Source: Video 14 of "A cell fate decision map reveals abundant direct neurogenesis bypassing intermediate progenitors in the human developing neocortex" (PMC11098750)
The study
The authors film basal radial glial (bRG) cells, progenitors with elongated processes, in slices of human fetal frontal cortex and cerebral organoids. They then fix and immunostain the slices for SOX2, EOMES and NEUN and match filmed cells to stained cells to identify daughter fates.

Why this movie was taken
It is cited with the fetal tissue examples (gestational weeks 14–17) used to follow the basal process through bRG division. Cells carry GFP from a retrovirus, shown in greyscale; GFP marks infected cells and their shape, not their fate. No drug treatment is described. Single panel, spinning disk, 20x objective; each frame is a maximum projection of an 80–100 µm stack (4–5 µm steps). The printed clock, read as hours:minutes, runs from 27:15 to 43:45; the interval appears to be about 15 min (inferred), and some frames are repeats. Scale bar 20 µm. Fate markers are not visible here. The caption does not say which cell is the one of interest.

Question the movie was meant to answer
How do the cell body and basal process of a bRG cell behave around division, and how does the process relate to the two daughters?

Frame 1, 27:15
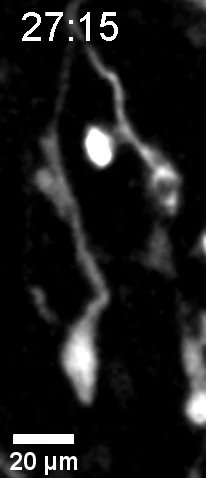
Basal radial glia are neural progenitors that sit away from the ventricle, in the outer part of the fetal germinal zone. Many keep a long basal process running toward the pial surface, which carries adhesion and signalling contacts and serves as a track for migrating neurons. In other work, bRG cells often jump their soma rapidly along the process just before mitosis (mitotic somal translocation, driven by actomyosin), then round up and divide. The process can persist through division, so one daughter may inherit it while the other must grow its own or go without. This movie follows that sequence; GFP shows only shape, so fate has to come from staining afterwards.

The most likely candidate, the lowest complete cell, appears to be in interphase: its soma is a tapered spindle, about 12 by 28 µm, not a mitotic sphere. It extends a single thick process for roughly 100 µm, presumably basally, with a sharp bend just beyond the soma; no long apical process is visible. Fainter swellings beside that process are probably another cell lying against it, though the projection could overlay cells at different depths. A neighbour bears a similar process that converges with it, and a compact, intensely GFP-filled cell between them shows no clear process.

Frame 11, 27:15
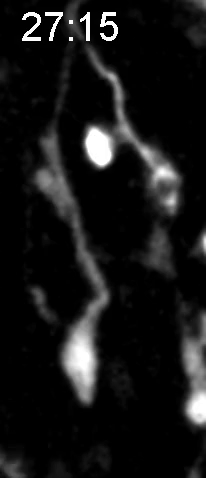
The cells have not advanced: the clock still reads 27:15 and the candidate bRG cell keeps the same tapered soma, the same bent process and the same neighbours, so this is a repeat of one time point. It therefore cannot tell us whether the soma is stationary or how long the cell has been in this state. The spindle-shaped soma and continuous process remain the starting point against which any translocation, mitotic rounding or process thinning will have to be judged.

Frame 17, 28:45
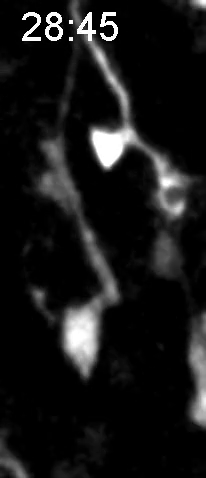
The candidate bRG cell shifts its soma a short way toward its process but does not enter mitosis. Its rear tip advances roughly 6–8 µm, mostly in the first half hour, then stalls. The soma broadens as the rear pulls in and the segment up to the bend shortens, then tapers again by 28:45 instead of rounding into a mitotic sphere. Actomyosin contraction at the rear probably drives this, but the step is small and could be interphase movement or the beginning of mitotic translocation. The basal process stays continuous.

The compact, strongly GFP-filled cell changes more: it goes from oval to wedge-shaped, with one corner reaching the neighbour's process. The faint bridge there at 27:15 becomes a bright junction by 28:30–28:45. It is probably extending along that process or using it as a support, though its own process may already overlap the neighbour's in projection. The neighbour keeps a GFP-poor hollow in its soma, either nucleus or vacuole. No cell divides.

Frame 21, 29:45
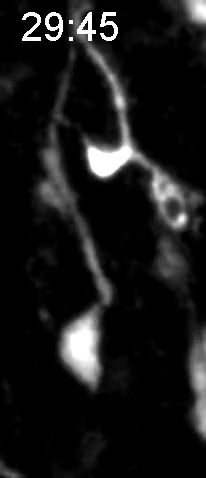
The candidate bRG cell remains in interphase and remodels its soma without making net progress along its process. Its rear tip shifts about 4 µm away from the process, but neighbouring cells shift similarly, so this is mostly tissue drift. The soma's front draws into a taper that feeds more directly into the basal process, while one flank bulges, mainly by 29:45. Cortical tension or nuclear repositioning could explain this; it is not mitotic rounding. A fine filament beside the soma fades, perhaps a short side process retracting.

The compact cell is probably exploring for attachment. It broadens from a wedge into a two-horned cup: one horn stays joined to the neighbour's process, while the other sends out a faint thread that reaches the candidate's basal process in projection at 29:45. Whether the two membranes touch cannot be told from a projection. The neighbour shows a second, smaller GFP-poor pocket beside its persistent one, favouring vacuoles over a nucleus, although overlapping cells could mimic this. No cell divides.

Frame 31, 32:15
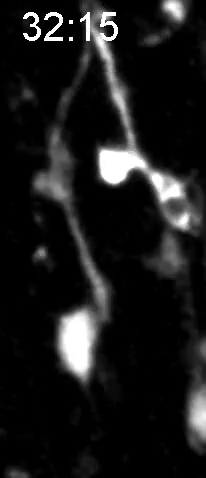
The candidate bRG cell contracts and relaxes its soma once without net shortening, and it neither rounds up nor divides. The soma first stretches as its rear draws to a point, from about 22 to 25 µm by 30:30, pulls in to about 20 µm by 31:30, then returns to about 22 µm with a fine rear filament at 32:15; its width hardly changes. Cortical contraction that pulls in the rear and then eases is a plausible cause. Because it reverses, it is weak evidence for mitotic preparation. The soma makes no clear jump toward the process, which persists and now meets a blunt shoulder instead of a taper.

The compact cell's side thread recurs for roughly two hours, then shortens and is gone by 32:15. That retraction leaves the cell polarized toward its neighbour: its opposite arm thickens along the connecting process. Adhesion there probably won out, though GFP cannot separate touching cells from a shared process. The neighbour keeps its large GFP-poor hollow, while the smaller pocket comes and goes, compatible with a changeable vacuole.

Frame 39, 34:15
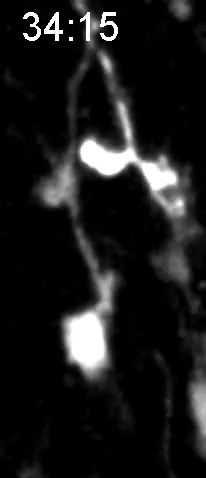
The candidate bRG cell thickens into a stouter body, closer to a pre-mitotic shape but not yet a sphere. Its soma broadens by about 2 µm at nearly the same length and its pointed rear blunts, while it makes no clear jump along its process. The basal process persists but looks slimmer by 34:00–34:15, with a knob at its base. Cytoplasm may be redistributing as cortical tension rises, though a shift in depth could also thin the projected fibre. The fainter swelling now lies mostly to one side of this continuous process, strengthening the view that it is a separate cell.

The compact cell holds its wedge shape until 34:00, then within about 15 minutes stretches into a curved rod, its free end extending close to the candidate's process. This resembles renewed protrusion; contact is unproven, and it stays joined to the neighbour's process. The neighbour fills its smaller pocket and grows a short side projection, while its large hollow becomes less sharply enclosed. No cell divides.

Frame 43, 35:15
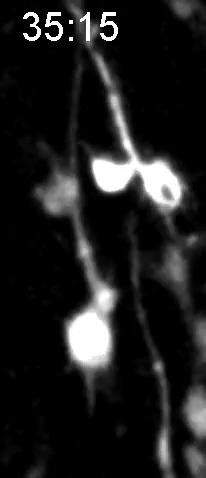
The candidate bRG cell is now close to a mitotic shape. Its angular corners smooth out, mostly between 35:00 and 35:15, leaving a nearly spherical soma with no clear jump along the process. Rising cortical tension at mitotic entry is probable, but GFP cannot show chromosomes. The basal process persists, its distal part fainter, while the knob at its base condenses into a round varicosity. A fine rear filament lengthens, either a retraction fibre left by rounding or a thin apical process.

The compact cell withdraws its free end within about 30 minutes and rounds up, so the reach toward the candidate was transient; only a faint thread remains. The neighbour absorbs its side projection and becomes a compact oval with a smaller, enclosed hollow. The two now flank the base of one process, so they could be sister cells, though no division was filmed.

Another cell's fine process appears to advance about 45 µm between them, nearly half of it in the first 15 minutes, probably by rapid growth, although a shift in depth may exaggerate it.

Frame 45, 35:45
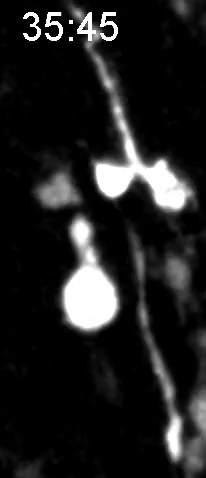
The candidate bRG cell now makes the jump that was missing, probably mitotic somal translocation. Its whole soma, rear edge included, advances about 13–15 µm toward the basal process in 30 minutes, while the faint neighbouring cell barely moves, so this is not drift. It first becomes a teardrop that engulfs the knob at the process base, then rounds into a larger sphere by 35:45, having already begun rounding before it moved. Rear actomyosin contraction is the likely motor. The rear filament disappears as the soma leaves.

The basal process stays continuous through 35:30, but by 35:45 it is reduced to a short stub with a bright varicosity and one faint isolated spot farther along the old route. The distal fibre has probably thinned below detection as cytoplasm gathered into the soma. In other human radial glia the basal fibre thins at mitosis until only intermittent varicosities show, without shortening (PMC5290330). Retraction is not excluded, and the spot could be the tip of the compact cell's thread. The faint swelling remains without the fibre, supporting a separate cell. No cytokinesis yet.

The neighbour's hollow shrinks to a faint patch, consistent with a vacuole, though intense GFP could also mask it. The advancing process now shows a swollen rear end, so it may belong to a migrating cell rather than be simple outgrowth.

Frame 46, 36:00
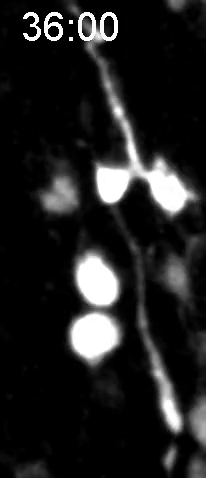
The bRG cell divides: within 15 minutes its mitotic sphere is replaced by two daughters of similar size in the same place, confirming that the 35:15-35:45 rounding and jump were mitotic entry and mitotic somal translocation. The daughters lie one behind the other along the process axis, so the spindle probably lay along it and the furrow cut across it. Only faint GFP spans the gap; that could be a midbody bridge or blur, so final abscission is unproven.

The varicose stub disappears, probably because its cytoplasm flowed into the basal daughter, which is oval with a blunt basal tip. That daughter is best placed to inherit the process. Ahead of it a very faint streak and an isolated spot lie on the mother's old route, with dark stretches between them. These fit a persistent fibre thinned to a few varicosities better than full retraction, but they are not continuous with the daughter, so persistence is not proven. The other daughter is rounder, with a small rear point.

The neighbouring fibre's swollen rear moves forward, leaving a fragment behind, while its thin front now reaches the compact cell in projection. This favours a migrating cell.

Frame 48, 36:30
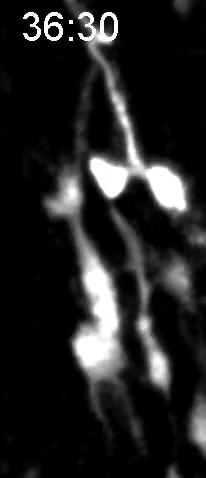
The basal daughter recovers the mother's basal process, answering the question left open at 36:00. It tapers at 36:15 into a fibre that passes the faint swelling and fades out, and by 36:30 the fibre can be followed much farther, toward the converging process. This covers tens of micrometres within half an hour along roughly the mother's old route, so cytoplasm refilling a persistent thin process is more likely than new growth. The fibre probably thinned below detection during mitosis rather than retracting.

The apical daughter loses its spherical shape as mitotic tension presumably relaxes. It spreads a thin skirt of cytoplasm away from the basal side, from which two fine processes emerge by 36:30. The basal daughter elongates over it, so one could belong to either cell, and abscission remains unresolved. Neither inheritance nor regrowth reveals fate.

The neighbouring fibre's swollen rear advances again, trailing a thread, which fits migration, though retraction of a process belonging to the compact cell is possible.

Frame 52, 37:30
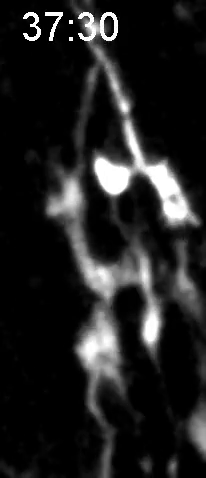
The daughters now pull apart, and the basal one keeps the mother's process. Its rear withdraws basally while the apical daughter stays put. The waist between them narrows by 37:00 and dims sharply at 37:15 and 37:30 without going dark, so the bodies are separating, but a thin bridge or overlapping edges still span the gap. Abscission is likely but unproven. The basal process becomes more evenly filled up to the converging process, supporting inheritance of a persistent fibre.

The apical daughter owns both fine processes, since they stay with it as its sister leaves. One thickens and reaches beyond the field away from the basal side, while the other is mostly fading by 37:30. It is probably selecting a dominant process, and its soma dims as it spreads. The basal daughter also gains a side link to the neighbouring fibre, thickening from 36:45; this may be a protrusion or another cell's overlap.

That fibre's swollen rear compacts and advances again, trailing a thread, further favouring migration. The neighbour's hollow reopens while its rear sprouts a point, again fitting a changeable vacuole.

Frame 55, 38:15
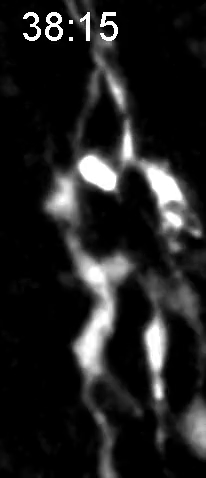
The apical daughter now takes on an elongated shape and pushes a basal arm toward its sister. Its skirt of cytoplasm is drawn in, its soma becomes a spindle, and the link across the dim waist thickens from 37:45 to 38:15. There, a strand from the basal daughter seems to lie alongside the apical soma, so overlapping cells are more likely than a bridge that widened again, though GFP cannot exclude an unsevered one. The apical daughter keeps its dominant process, and its second persists with a small terminal knob. The basal daughter keeps the inherited process, although it looks fainter, and its side arm separates from the neighbouring fibre to end bluntly.

That fibre's front withdraws from the compact cell while its swelling elongates apically into a beaded trail, which weakens steady basal migration and suggests reversal or retraction.

By 38:15 the compact cell has left the neighbour's process and lies against the inherited one in projection, perhaps switching support. The neighbour's rear becomes more vacuolated and frayed, possibly an early sign of stress.

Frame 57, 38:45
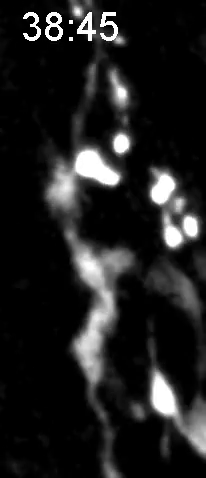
The neighbouring cell dies by fragmentation, bearing out the stress suspected at 38:15. At 38:30 its soma is still joined to its process, although its rear lump has pulled off and the process base has swollen. Within the next 15 minutes the soma breaks into several rounded, GFP-filled bodies and its process into separate beads. This resembles apoptotic blebbing, where caspase-activated contraction and cytoskeletal breakdown divide a cell into sealed bodies; its earlier changing hollows may have been early damage, and phototoxicity could contribute. The inherited basal process beside it stays continuous, as does the compact cell, so the damage is local to that cell.

The daughters hold position, overlapping in projection. The apical one keeps its dominant process, while its second fades to an isolated knob, probably a retracting or severed remnant.

The fibre's swelling compacts into a teardrop and moves apically by about its own length, trailing a thin basal thread. This favours a migrating cell that reversed direction over simple retraction.

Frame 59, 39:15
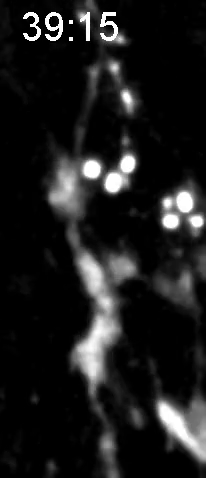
The compact cell now dies too, correcting my 38:45 view that the damage was confined to its neighbour. Within 15 minutes it splits into separate, unequal, GFP-filled spheres, which resembles apoptotic fragmentation rather than division; one sphere may instead be a bead from the neighbour's broken process. The neighbour's remains reshuffle, then round into four discrete bodies by 39:15. Near-simultaneous death could reflect a shared lineage or shared stress, including phototoxicity, but GFP cannot tell these apart.

The bRG daughters survive beside them. The basal daughter keeps the inherited process continuous past the debris, so the compact cell was not part of that fibre. Its supposed side arm looks separated by 39:15, making an overlapping cell more likely. The apical daughter keeps its dominant process, while a faint thread now seems to run toward the knob, so severing is less certain.

The migrating cell stretches from a teardrop into a rod as its rear advances apically, following its leading process and leaving its basal thread faint.

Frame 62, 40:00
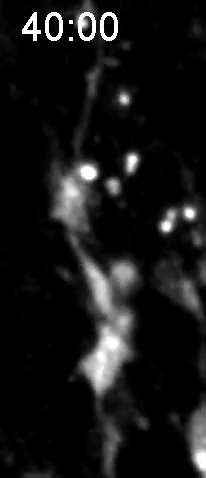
The two daughters now resolve into distinct cell bodies, making an overlap of sister cells more likely than a persistent cytoplasmic bridge. The broad band joining them lasts through 39:30. By 39:45 a notch divides it as the apical daughter draws in its basal arm and gathers into a shorter, angular soma. At 40:00 a small rounded lobe still sits at the junction, so contact continues and abscission is not proven. From 39:45 a faint filament nearly 20 µm long also runs basally from the junction along the basal daughter's other flank. It could be a new protrusion of either daughter, or an unrelated fibre.

The basal daughter slims into a spindle that feeds smoothly into the inherited process, which stays continuous past the debris. The apical daughter keeps its dominant process, and its second still ends in a knob on a faint thread. The supposed side arm rounds up as its own body, strengthening the case for a separate cell.

The dead cells' bodies shrink, dim or scatter, consistent with degradation or engulfment, though no phagocyte is labelled. The migrating cell continues apically, its rear almost leaving view and its basal thread fading.

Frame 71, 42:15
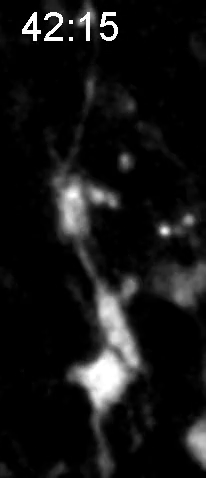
The basal daughter slides its soma apically, back alongside its sister. Its rear thins around 40:45, then by 41:15-41:30 joins the junction lobe into a rod along the apical daughter's flank. A compact swelling at its basal end spreads out by 42:15 as the whole soma thickens. Cytoplasm or the nucleus may be moving into a newly extended rear, though GFP cannot show which. A narrow dark cleft now runs between the sisters, strengthening the case for two separate, touching cells; abscission remains probable.

The apical daughter seems to try a basal process and lose it. At 40:15 the faint filament beside its sister joins its basal tip, then shortens and is gone by about 41:00. In other human radial glia the second daughter regrows a basal fibre guided by its sister's (PMC5290330), so this may be a failed attempt. It stays anchored on its dominant process and becomes stout, with a lateral point, while its second process breaks into faint beads. The basal daughter keeps its basal process, but beyond the now compact, faint neighbouring cell the fibre dims and that cell bears two fine processes, so its distal ownership is less certain.

The supposed separate body beside the basal daughter shrinks steadily, so a retracting arm or dying fragment is again possible, contrary to my 40:00 reading. The dead cells' remnants continue to fade.

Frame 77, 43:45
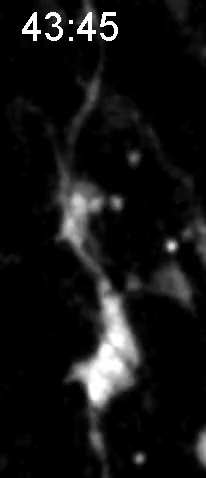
The sister cells stay pressed together as the basal daughter compacts. Its slender rear tip blunts at about 43:15, and by 43:30 GFP concentrates beside the apical daughter, probably as cytoplasm or the nucleus shifts rearward. Dark clefts still mark their contact, although one seems to cut into the apical soma, so the exact boundary and abscission remain unresolved. The apical daughter keeps its dominant process, while the beads of its second process almost vanish, consistent with loss.

The basal daughter retains its process. By 43:45 a strand skirts the faint neighbouring cell toward the fork as that cell becomes angular, making a continuous inherited fibre more plausible, though the strand could belong to that cell.

The small body beside the basal daughter dims and separates from it while a faint bridge links it to another cell; it may be that cell's process tip, rather than the daughter's arm. Nearly eight hours after division, the basal process is still asymmetrically distributed, but fate requires the staining.

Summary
A basal radial glial cell anchors itself with a long process, presumably running toward the pia, and must round up and divide without losing that polarity. From 27:15 the candidate cell keeps a tapered soma and a continuous basal process. After one reversible contraction near 31:30, it broadens at roughly constant length from about 32:45 and is nearly spherical by 35:15. Between 35:15 and 35:45 its soma jumps about 13–15 µm along the process, probably mitotic somal translocation driven by actomyosin, while the process fades to a stub and a faint spot. By 36:00 two similar-sized daughters lie along the process axis.

By 36:30 the basal daughter shows a process along the old route. The apical daughter extends two fine processes, keeps one pointing away from the basal side and loses most of the other. The waist between the daughters thins at 37:15–37:45 without clearly breaking, then they come together again, with the basal daughter's soma sliding back alongside its sister by 42:15. They remain pressed together at 43:45. Nearby, two other cells fragment between 38:30 and 39:15.

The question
The movie answers this partly. The soma thickens, rounds, translocates basally and divides (32:45–36:00). Afterwards the basal daughter bears the basal process (36:30, 38:45, 43:45), while the apical daughter builds an opposite process and at most a short basal filament that is gone by about 41:00, so basal process distribution is asymmetric. Inheritance of the mother's fibre is the best reading: faint traces lie on its route at 35:45–36:00, and a long process fills that route within 30 minutes. It is not proven, because those traces are discontinuous and late in the movie the distal part overlaps a faint neighbouring cell. Abscission is probable but not resolved. GFP cannot tell whether the process relates to daughter fate; that needs the SOX2, EOMES and NEUN staining.

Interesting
1. The basal process almost vanishes at mitosis, then reappears. One spot stays at nearly the same place on its route from 35:30 to 36:15, as if a thin tube persisted while cytoplasm drained into the rounding soma and later refilled it. Human radial glia elsewhere thin their fibre to intermittent varicosities at mitosis, whereas human neuroepithelial cells retract and quickly regrow theirs (PMC5290330). I am fairly confident of thinning; the spot could belong to the compact cell, and a depth shift could mimic fading. Membrane-targeted GFP with faster, finer z-sampling would distinguish these.

2. Two neighbouring cells fragment within about an hour while the dividing cell's daughters survive. Fragmentation is clear and apoptosis likely, but the cause is unknown: shared lineage, contact or phototoxicity. A caspase reporter, clonal barcoding and reduced-light controls would test this.

3. A cell with a long fibre first moves its swollen end about 40 µm basally (35:15–37:45), withdraws its front, then travels a similar distance apically (38:00–40:00). This could be a migrating neuron or progenitor reversing direction, perhaps after losing support from the neighbouring cells; its withdrawal began before they visibly fragmented. I am moderately sure of the reversal, less of the identity. Nuclear and centrosome labels, post-hoc staining and targeted ablation of neighbouring cells would test both.

